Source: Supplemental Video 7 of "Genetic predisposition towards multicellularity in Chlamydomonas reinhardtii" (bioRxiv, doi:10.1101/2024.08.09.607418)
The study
The authors mixed ten C. reinhardtii strains (two lab strains, eight field isolates) in equal proportions and kept replicate populations under either predation by the protist Paramecium tetraurelia or settling selection by slow centrifugation, with weekly transfers for 40 transfers (about 600 generations). Isolates were then cloned by repeated plating and compared with the ancestors.

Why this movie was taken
It belongs to a time-lapse set used to examine how ancestral and evolved strains reproduce. This one shows an evolved isolate from the predation treatment, grown without the predator; by the order of the videos it is probably PS12-40-C, but the caption does not name the strain. Growing cultures were vortexed, diluted in TAP medium and put in a 96-well plate. Single-panel greyscale transmitted-light view of the well bottom, 200x magnification, no stain or fluorescent marker. The methods state one image every 30 min for 72 h; the file has 135 frames. No clock or scale bar is visible in the two frames seen.

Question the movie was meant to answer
How do the cells of this isolate reproduce, and how do cells and any groups of cells change over time?

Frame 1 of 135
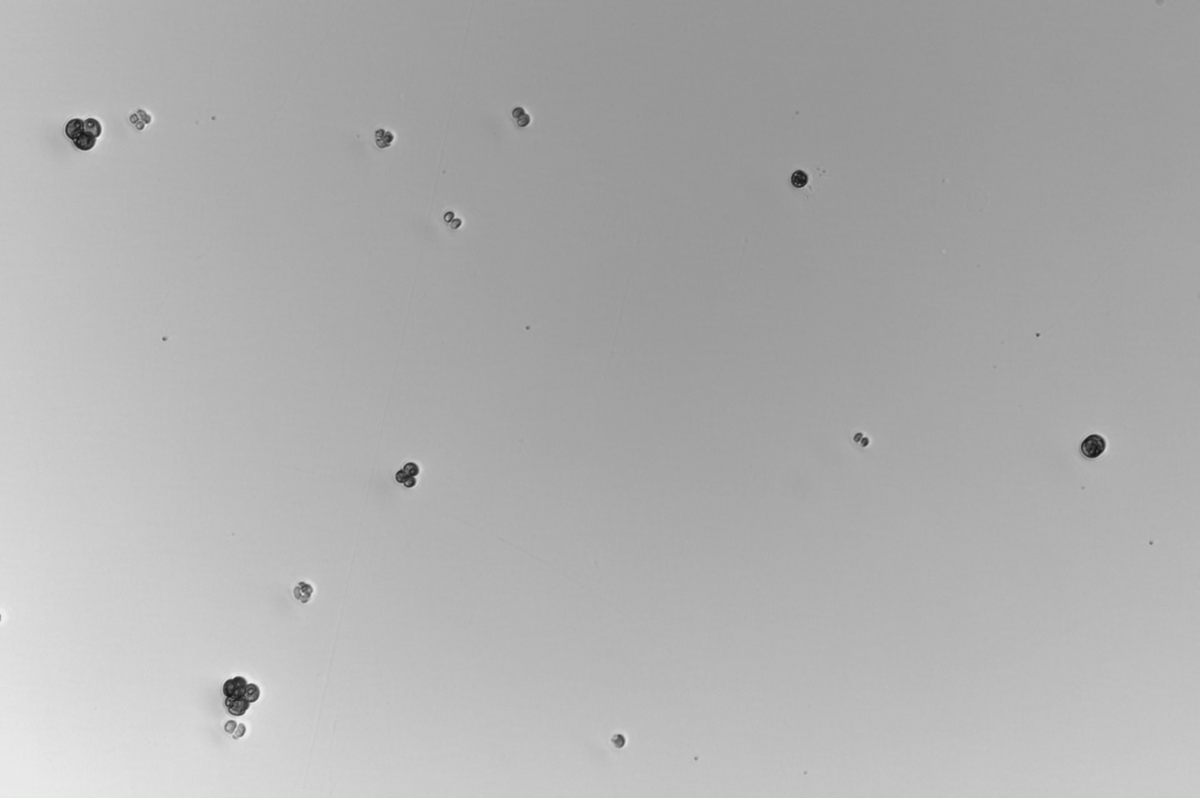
Chlamydomonas is normally unicellular: each cell has a single cup-shaped chloroplast, a glycoprotein wall and two flagella. It grows severalfold in volume, then divides rapidly by multiple fission inside the mother wall, typically into 2, 4, 8 or 16 daughters. In wild-type strains the daughters secrete a lytic enzyme that digests this wall, then swim apart. A lineage evolved under predation by Paramecium might instead keep its daughters together, making a group too large to swallow easily. The movie asks whether this isolate does so with no predator present, and whether its groups grow by division or by cells joining.

Already most of the cells sit in groups. Compact clusters of about three to seven large, dense cells lie among pairs and quartets of much smaller, paler cells, while two dense round cells stand alone. Because the culture was vortexed before plating, the clusters are probably held by retained wall or matrix, although cells could have settled together afterwards. The tight pairs and quartets fit sister cells from one fission. The pale cells absorb and refract little light; they may be young daughters with little chloroplast mass, or dying cells or remnants, and only later growth can decide. One frame cannot show division or motility.

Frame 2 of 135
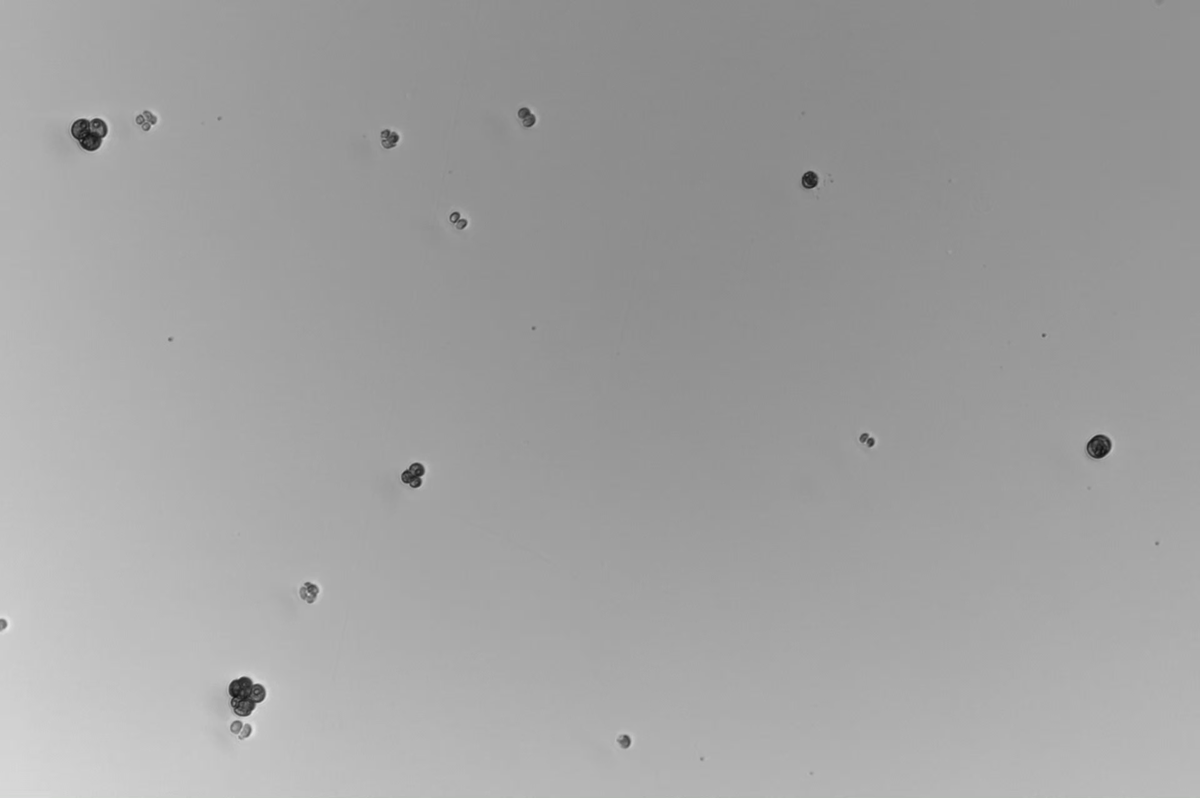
The groups hold together and none of the cells visibly divides over this interval, nominally about half an hour. Each large cluster, quartet and pair keeps the same cells in the same arrangement. That is expected of cells bound by shared wall or matrix, though cells merely resting together on the well bottom could look the same. The whole field shifts together, so the cell appearing at the edge has not swum in.

The cells are also not swimming. A flagellated Chlamydomonas typically covers about 100 µm per second and would be somewhere else entirely, yet nearly every cell keeps its place relative to its neighbours. One lone dense cell moves by only a fraction of its diameter, probably a passive roll or nudge. Enclosure in wall material or loss of working flagella could explain this stillness. The interval is short against hours of growth before fission, so the pale cells' fate remains open.

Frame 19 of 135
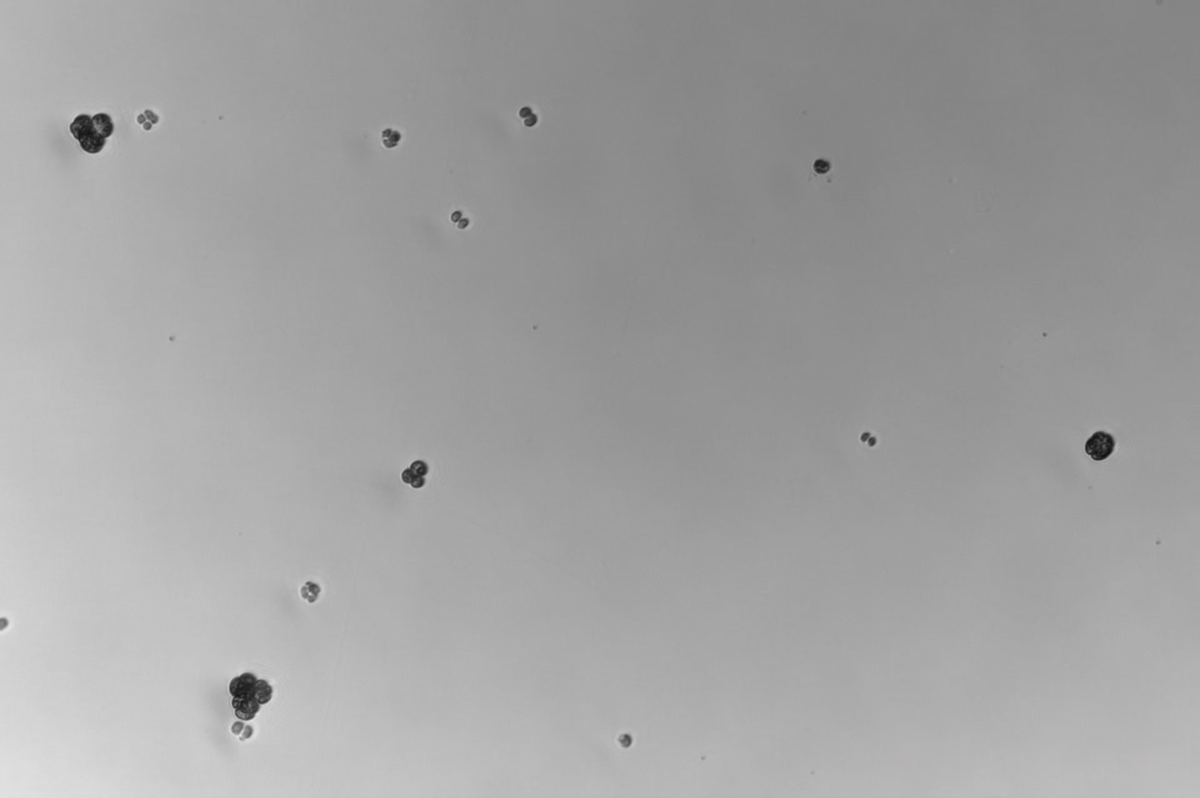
Multiple fission has begun in three places, in the largest lone cell and in cells of both large clusters, after hours of growth. Over nominally eight and a half hours, the lone cell widens by about a fifth, roughly 70% more volume, then late in the interval becomes lobed with a notch on one side. In the three-lobed cluster one large cell is cut by a cleft by about 7.5 hours, and its neighbour furrows and divides an hour later. A cell on the flank of the lower cluster also loses its smooth outline and starts to lobe. Both clusters swell and darken first, consistent with photosynthetic or acetate-fed growth. No cell joins them, so they expand by growth and division in place rather than by aggregation.

The pale pairs and quartets keep their cell number and size; arrest and death both remain possible. The smaller lone dense cell creeps about one diameter, then stops, and tiny particles pivot around with it. Adhering matrix could carry them along, and passive rolling explains the motion better than swimming. This cell also shrinks by nearly a tenth in diameter and pales, so it is losing material rather than heading for division.

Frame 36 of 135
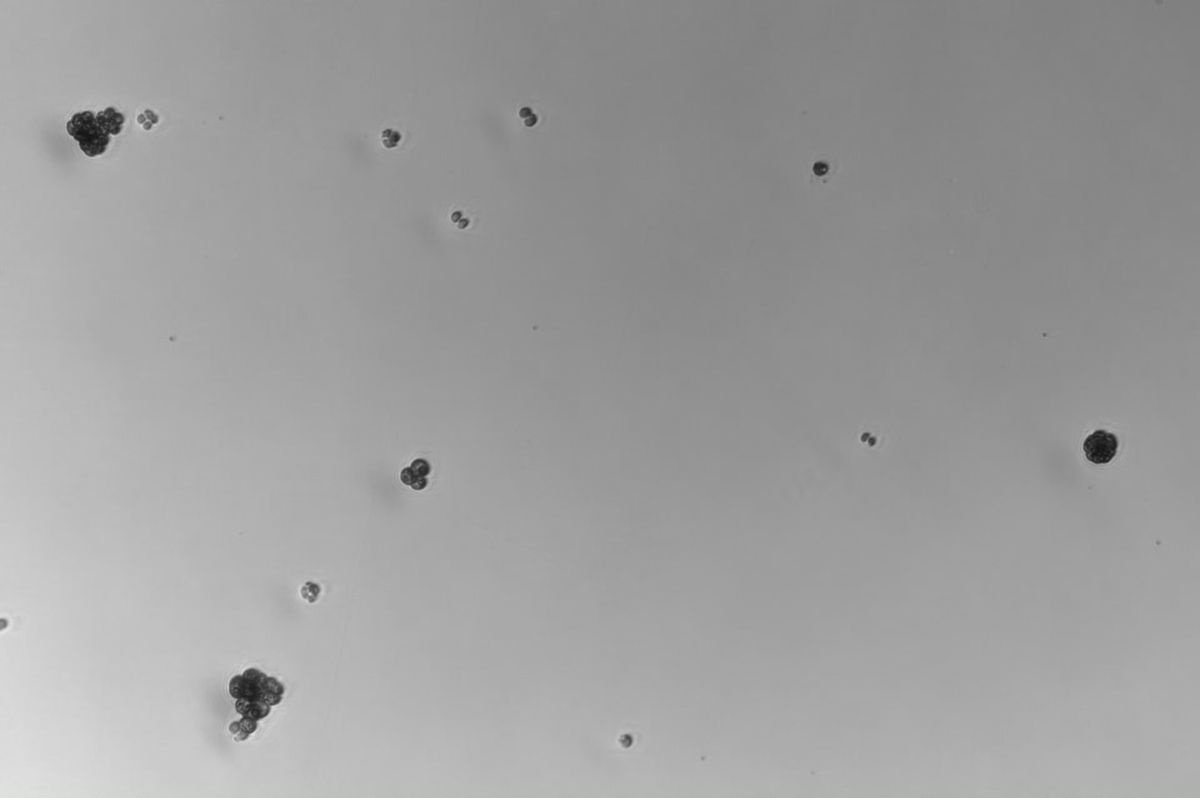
The large dense cells are reproducing by multiple fission, and their daughters stay where they were born. The largest lone cell, only notched before, has become a mulberry-like ball of many small cells, confirming that it was dividing. In the three-lobed cluster, the fissions already under way are completed within the first two to three hours, leaving rosettes of smaller cells. The flank cell of the other big cluster becomes a rosette too, but that cluster's tail cells are still whole; it reaches the pale pair because its lowest cell slips down onto the pair within about half an hour, at about 14.5 hours. Both clusters gain cells by division, with no arrivals.

The lone ball keeps its scalloped outline for hours while widening by about a sixth, so its daughters grow at once, and none disperses. Probably the mother wall is incompletely digested or sticky matrix binds the daughters, though delayed hatching remains possible because the wall cannot be resolved.

The middle cluster widens by about an eighth without fission, so the groups are not synchronized. The other pale pairs and quartets hardly change after nominally 17.5 hours, making arrest or death likelier than slow growth.

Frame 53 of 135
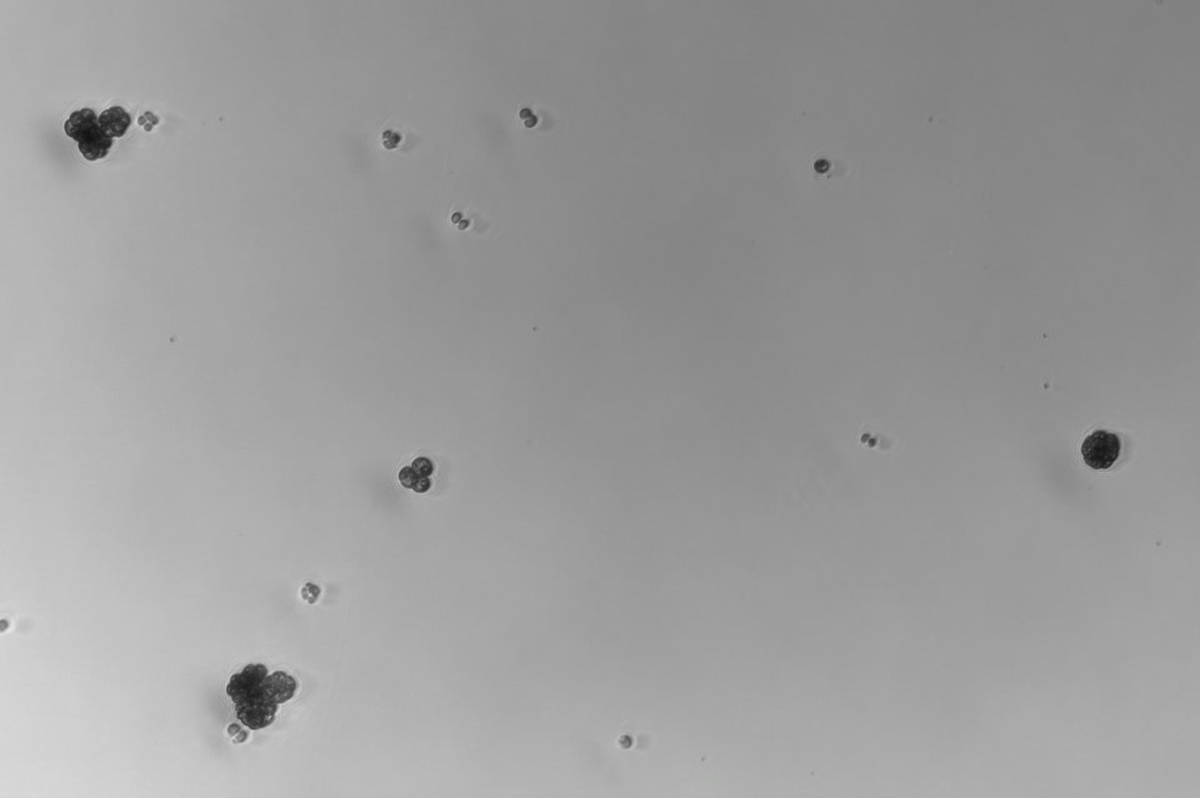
The remaining large cells of the lower cluster now divide one after another, while families born earlier keep growing together. The lowest tail cell splits at about 18.5 hours, the cells above it follow within the next few hours, and the rounded cells on the far side also become lobed. By about 24 hours the loose tail is a compact mass of small cells, so it fills out mainly by fission followed by growth, with no arrivals. The flank rosette swells into a rounded ball of small cells, so each lobe probably represents the family of one earlier large cell. The pale pair at the tip stays distinct and pale.

Over these nominal eight and a half hours the lone mulberry-like ball widens steadily by about a seventh, keeps its scalloped outline and visibly releases no cells. An ordinary short wait before hatching is therefore unlikely, and an undigested, stretching mother wall or sticky matrix probably holds the daughters, although neither layer is resolved.

The middle cluster grows just as fast, widening by about a sixth, but keeps its few large cells, so growth alone does not yet trigger their fission. The other pale pairs and quartets remain unchanged at about 26 hours, strengthening the case for arrest or death.

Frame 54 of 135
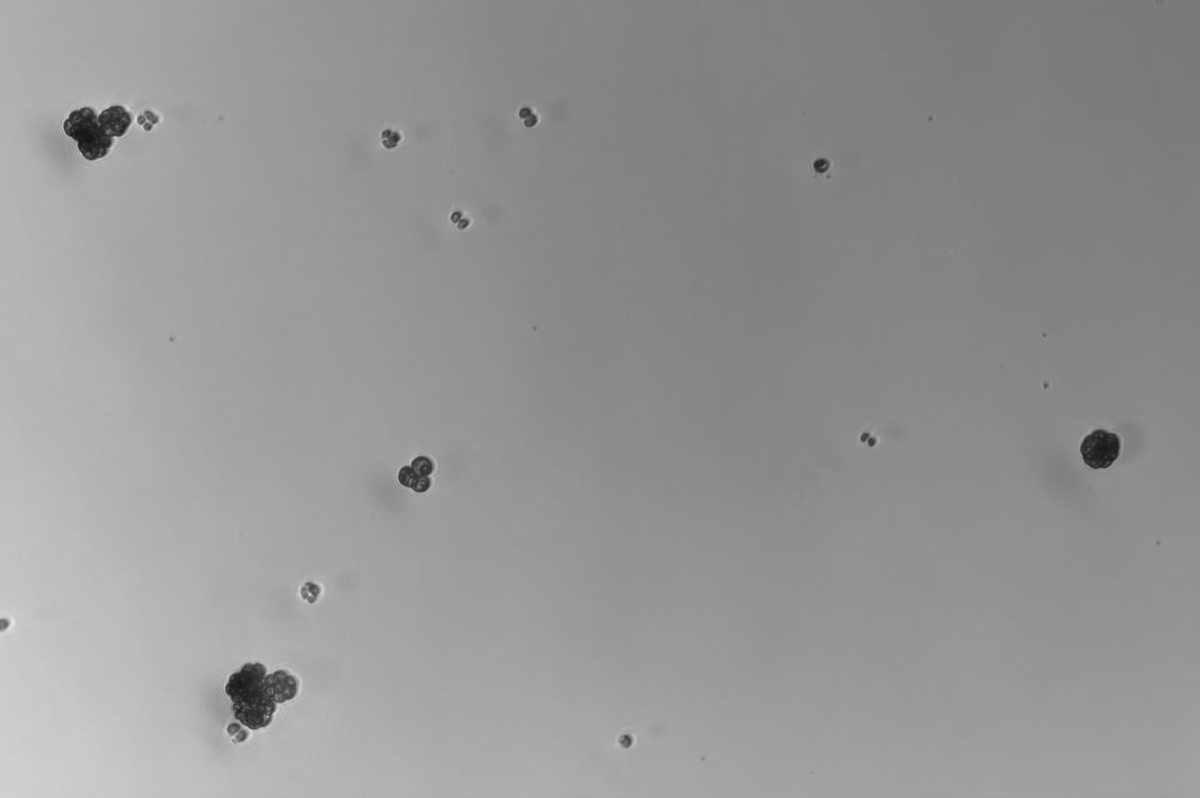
The system does not visibly change over this nominal half hour. The lone ball keeps its size, scalloped outline and tightly packed cells, and both large clusters keep every lobe, with no cell leaving or arriving. In wild-type Chlamydomonas, hatched daughters swim off within minutes, so a released family would probably have left a gap or an emptied wall by now. One more interval without release adds only slightly to the case for lasting retention, and growth at the pace seen earlier would be too small to detect in this time.

The middle cluster still shows its few large, rounded cells without new cleavage furrows. Because one round of fission typically takes roughly half an hour to an hour, these cells have probably not yet started dividing. The pale pairs and quartets keep their cell number; the pair nearest the ball looks darker and crisper, but a slight focus change explains that better than renewed chloroplast growth.

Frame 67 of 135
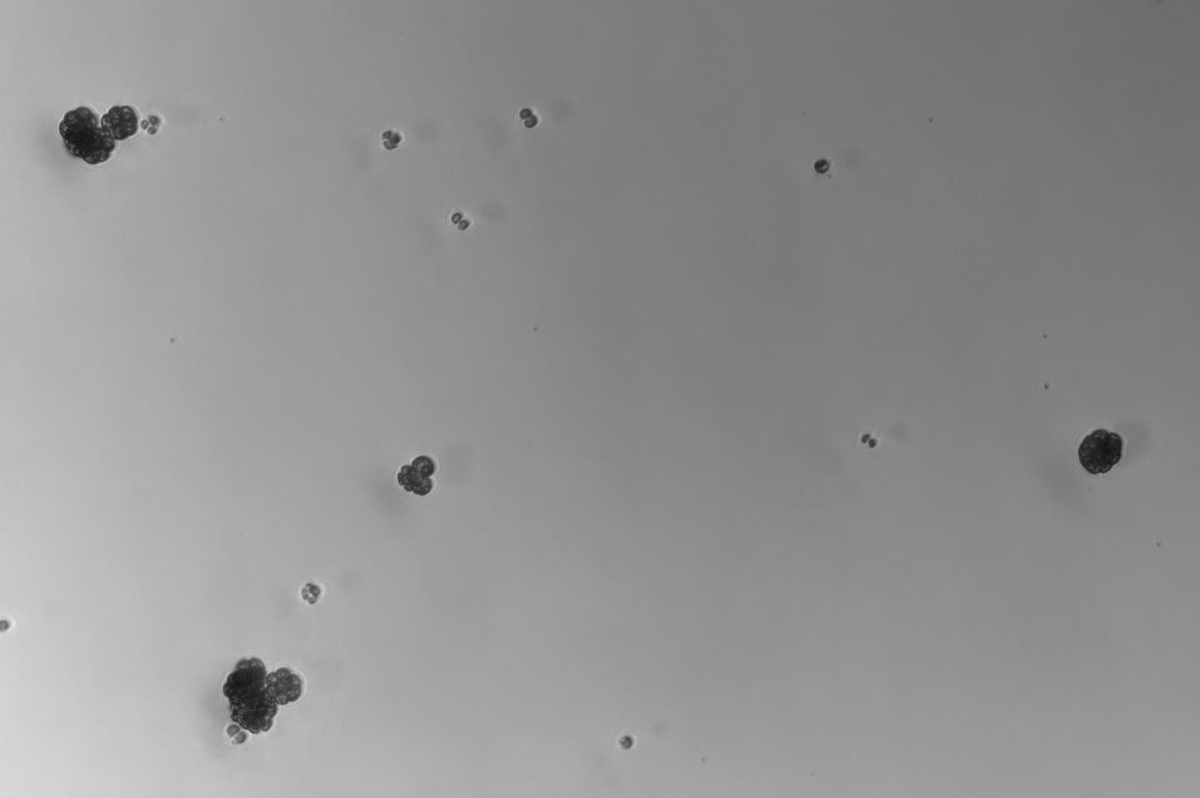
The middle cluster has now started multiple fission, one cell at a time. Its left cell, smooth at the start, becomes a knot of smaller cells within about an hour or two. The lower cell looks lobed by about 32.5 hours, while the upper one stays round. The cluster widens by only about 8%, less than the undisturbed lone ball, as expected when cleavage partitions a mother cell's existing volume. The daughters stay in place, so a third group shows retention after division. Sister cells probably reach the division threshold at different times, even when attached.

Elsewhere the retained daughters keep growing. Over nominally six and a half hours, the lone ball widens by about an eighth and its scallops coarsen, so its cells are enlarging together. In the three-lobed cluster, the lobes shift in one small slip at about 29 hours, so that two of them pack into one mass while the third stands farther out, nudging the neighbouring pale quartet. Growth pressure probably drives this; eventual breakage at that narrow junction is possible, but none is seen. The pale groups still do not grow.

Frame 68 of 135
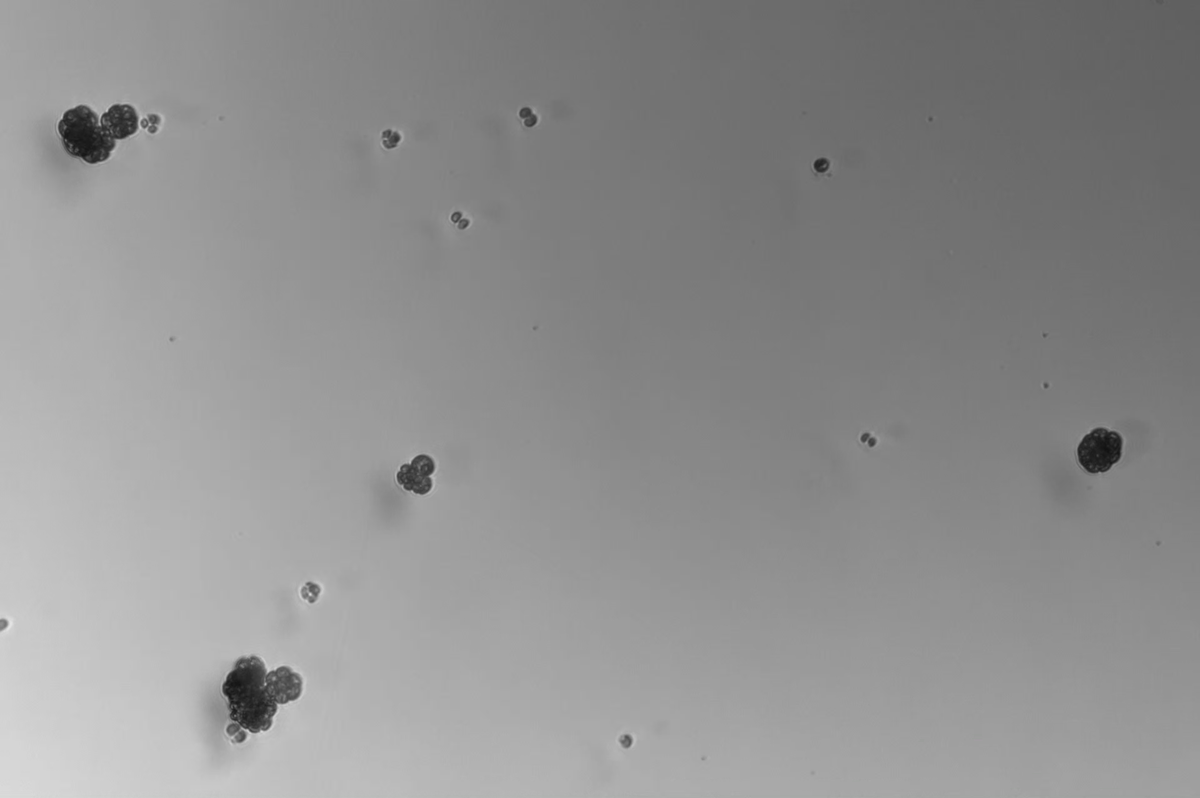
The system does not visibly change over this nominal half hour. All three dividing groups keep their daughters: the newly cleaved knot in the middle cluster stays against its two sister lobes, and the lobe pushed outward from the three-lobed cluster remains attached at its narrow junction. For the middle cluster this is still early, because wild-type daughters can also wait inside the mother wall for a while before hatching. The lone ball is stronger evidence, having held its family through many hours of growth. A thin line follows part of its edge and could be a stretched mother wall, but a diffraction fringe would look the same.

The smaller lone dense cell, with its particles beside it, remains single after about 33.5 hours and is now about 15% narrower than at the start, close to 40% less volume, and paler. Dense contents alone therefore do not mean that a cell is about to divide; this one has lost material and is probably arrested or dying. The pale pairs and quartets remain unchanged.

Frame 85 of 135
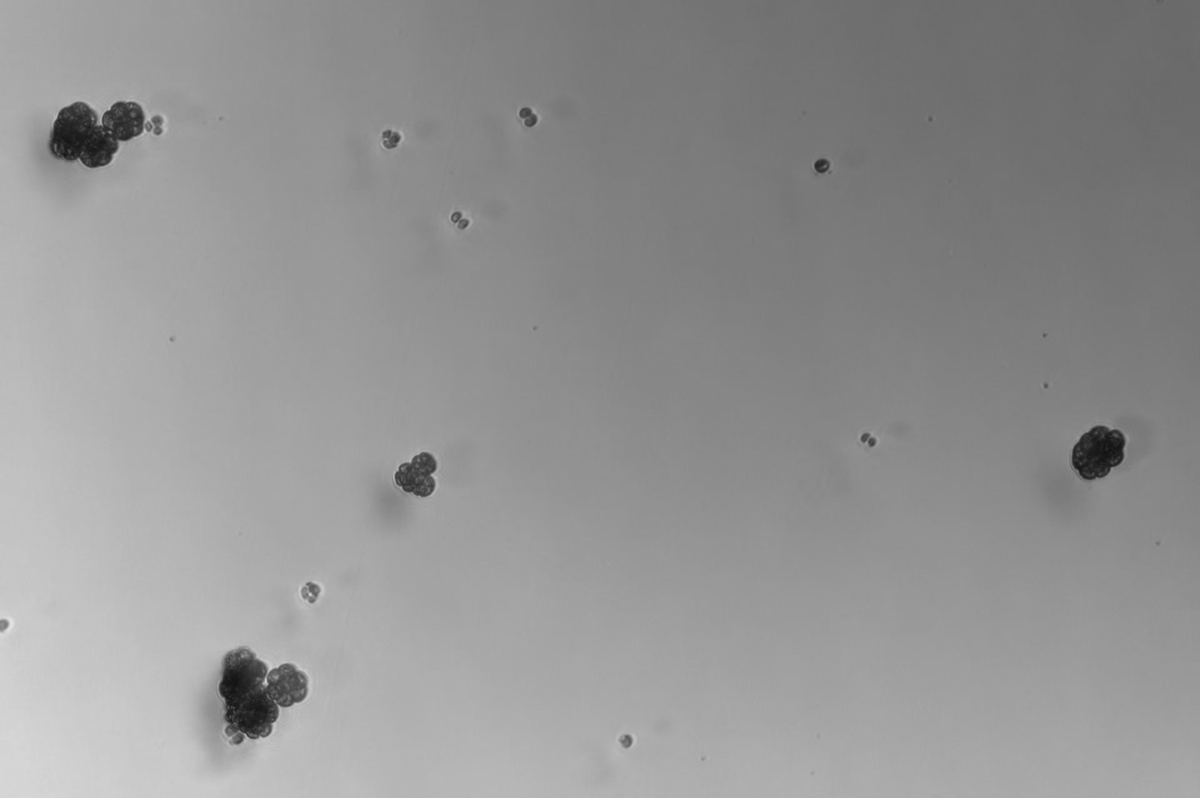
The retained families keep growing, and the lone ball no longer keeps a spherical form. Over nominally eight and a half hours it gradually becomes oblong, with coarser scallops and cells bulging at one end, yet no cell leaves. An intact, evenly stretched mother wall would tend to keep it round, so the wall has probably given way locally while wall remnants or matrix still hold the cells. Uneven growth, or a slow roll that exposes a different side, could also contribute.

In the middle cluster, the upper cell, the last still round, becomes lobed late in the interval, so it has probably begun its own fission about 13 hours after the first of its attached sisters.

The lobes of both large clusters expand and bulge apart as distinct families. In the three-lobed cluster a fourth family gradually emerges from behind the others from about 37.5 hours, so this group probably descends from four cells rather than three. It pushes the pale quartet slightly farther. The junctions hold, so growth pressure has not yet split a group. The small lone dense cell and the pale groups remain unchanged at about 42 hours.

